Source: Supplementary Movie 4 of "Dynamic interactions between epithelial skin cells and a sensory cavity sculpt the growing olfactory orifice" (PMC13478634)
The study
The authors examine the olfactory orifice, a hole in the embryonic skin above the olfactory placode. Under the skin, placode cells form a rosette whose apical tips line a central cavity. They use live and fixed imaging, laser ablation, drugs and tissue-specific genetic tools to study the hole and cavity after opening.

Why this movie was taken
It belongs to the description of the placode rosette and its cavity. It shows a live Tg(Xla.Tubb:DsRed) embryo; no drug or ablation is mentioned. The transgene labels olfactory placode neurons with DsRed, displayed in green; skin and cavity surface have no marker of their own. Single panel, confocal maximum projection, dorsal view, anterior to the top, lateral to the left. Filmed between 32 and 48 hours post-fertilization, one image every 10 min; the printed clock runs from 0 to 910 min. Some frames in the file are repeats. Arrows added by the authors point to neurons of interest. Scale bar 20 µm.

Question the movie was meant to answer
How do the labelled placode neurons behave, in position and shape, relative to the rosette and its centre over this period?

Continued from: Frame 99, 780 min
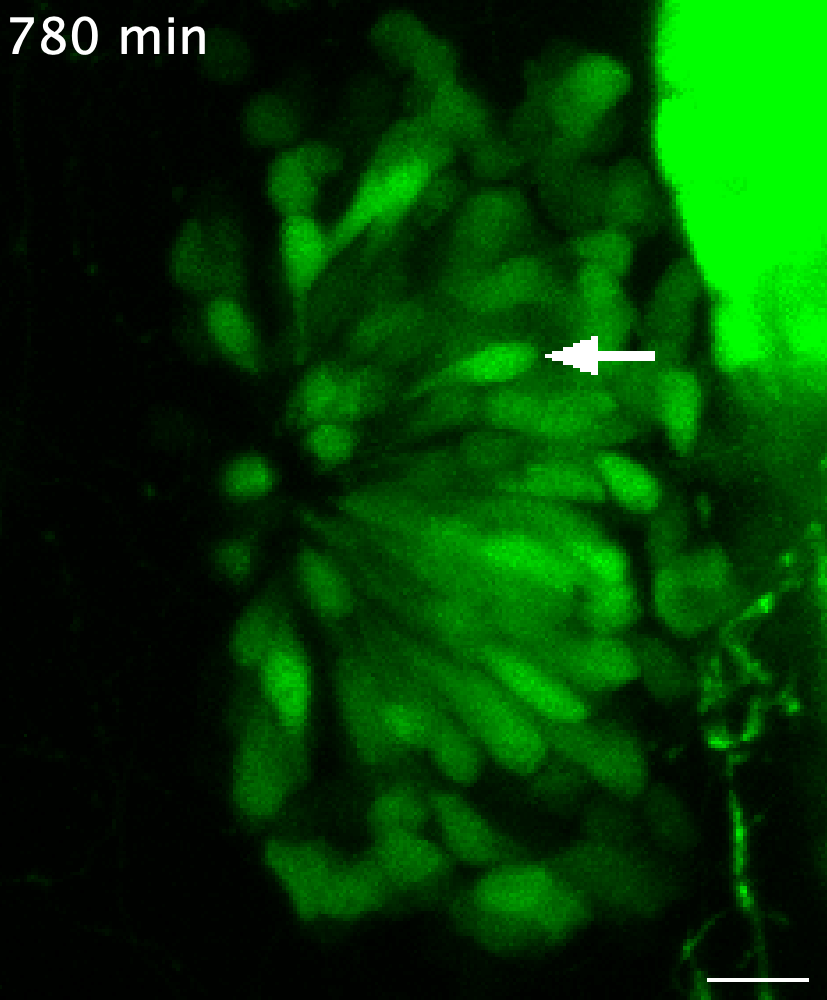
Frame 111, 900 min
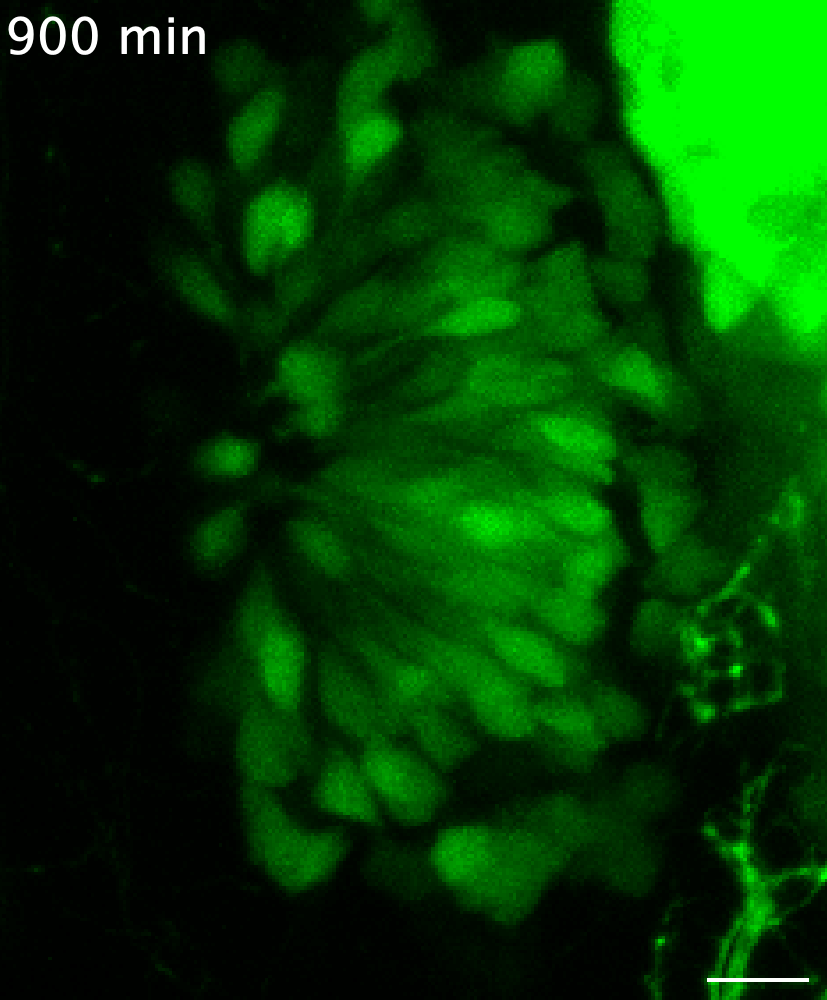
The arrowed medial neuron now finishes shaping a bipolar form in two steps, first by growth at its process and then by retreat of its soma. Between 800 and 840 min the soma holds its distance from the centre while the tip advances about 5 µm, reaching close to the small bright cells there. From about 850 to 900 min the soma backs away about 5 µm, while other medial neurons do not, and the process lengthens, thins and dims. This repeats the anterior neuron's earlier retreat and fits a dendrite drawn out from a tip held near the centre, but attachment at the cavity remains unproven and a depth shift could add to the dimming.

Anteriorly, shape is less settled. One neuron's thick arm merges with its stalked neighbour at 790–800 min, then parts on its own side. By 810 min the neighbour is a larger triangle pointing back and the first cell is smaller, so the arm seems to stay with the neighbour; an overlapping third cell sliding across could explain this. The neighbour then rounds into a notched soma by 900 min, its stalk no longer visible; detachment or overlap with another cell is possible.

Outside the rosette, the beaded neurite becomes a thicker, branching bundle, probably peripheral sensory axons such as trigeminal endings, which innervate zebrafish skin (PMC2805760). Most established neurons remain convergent, so individual remodelling continues within a stable rosette.

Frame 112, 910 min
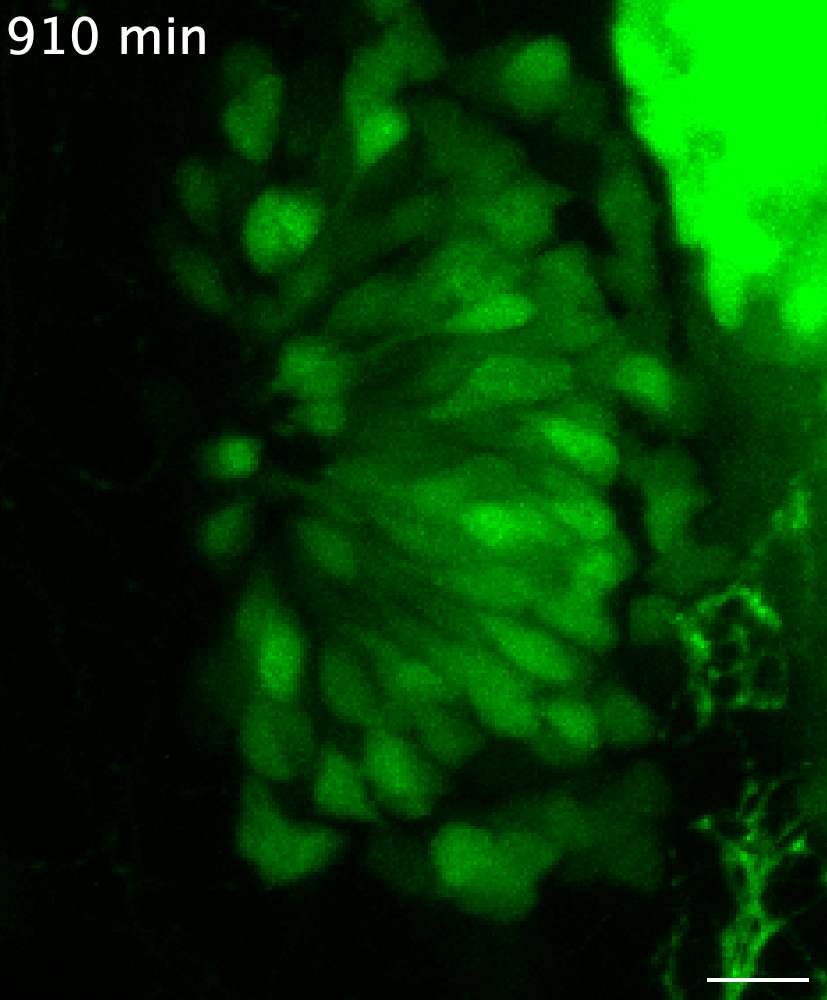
The rosette ends the recording with its radial order intact, and little changes in these last 10 minutes. The medial neuron keeps its slim soma and still trails a faint thin process toward the small bright cells beside the centre. This favours a thinned dendrite over complete retraction, although its attachment at the cavity remains unproven. The anterior rounded neuron loses its notch and shows no stalk. It could have detached, but its process could also lie hidden or at another depth. Most other changes are small shared shifts, and the neurite bundles outside the rosette look dimmer and more broken, so a slight depth change is more likely than remodelling.

Over the whole period, then, some neurons move in, polarize and build inward processes while others stall or round up, as most established neurons stay converged. Anchored apical tips probably hold that order, but this neuronal reporter cannot show the anchors or the cavity surface.

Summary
The olfactory placode keeps a stable radial framework while adding and reshaping individual neurons. In this rosette, established sensory neurons keep somata outside and dendrite-like processes converging on a shared centre from 0 to 910 min. Apical adhesion probably holds that order.

Neurons at the margin are more plastic. Two rounded lateral neurons polarize inward between 80 and 240 min, and both have thin processes reaching the dark centre by 350 min. A bright posterior neuron leaves the edge after 240 min, slides past its neighbours, and becomes a stable radial spindle by 490–510 min. An anterior rounded neuron emerges beside a stable spindle by 400 min, slides laterally, then has a slender stalk by 620 min as its soma backs away. One medial neuron pushes between neighbours by 520 min and stays among the spindles. A second, farther anterior, rounds up by 640 min, becomes a slim spindle by 740–760 min, extends its process further by 840 min, and then backs its soma away. Some polarized neurons later round up, so remodelling is not one-way.

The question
Neurons at the edge move into the rosette or along its margin and change from rounded or wedge-shaped to elongated, with a process pointing at the centre, while most established neurons stay converged. The movie answers this clearly for shape and projected position: compare the lateral pair at 0 and 240 min, then one of them with a thin process at 440 min; the posterior traveller at 240, 440 and 510 min; the first medial neuron at 440 and 520 min; and the second at 660 and 780 min. It answers only partly whether these cells integrate, because a cytoplasmic neuronal marker in a projection shows neither apical attachment, nor depth, nor the cavity surface. Crowding also makes some identities uncertain.

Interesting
1. Two neurons slide along the rosette's edge, one of them settling as a spindle afterwards (350–510 min). They may be searching for a free site or apical contact. The sliding is fairly certain, the search a guess. Sparse membrane labelling with an apical junction reporter, plus mosaic loss of adhesion proteins, would test it.

2. Two somata move outward as their processes lengthen: an anterior one by about 10 µm (590–660 min), with its visible tip staying about 20 µm from the centre, and a medial one by about 5 µm (850–900 min) while its neighbours do not. The dendrite may be drawn out behind a retreating soma from an anchored tip, as early axons of this placode are drawn out from tips held at the brain (PMC5561127). I am fairly sure of the movement and unsure of the anchor. Tracking the tip in 3D and cutting the process by laser would test it; an anchored, tense process should recoil.

3. Polarized neurons lose visible processes and round up, laterally by 720 min and anteriorly by 900 min, and one bright sphere beside the anterior neurons vanishes within about 30 min (260–290 min). They may detach, die, turn over or simply shift depth; my confidence is low. 3D tracking with membrane, nuclear and cell-death reporters would separate these.

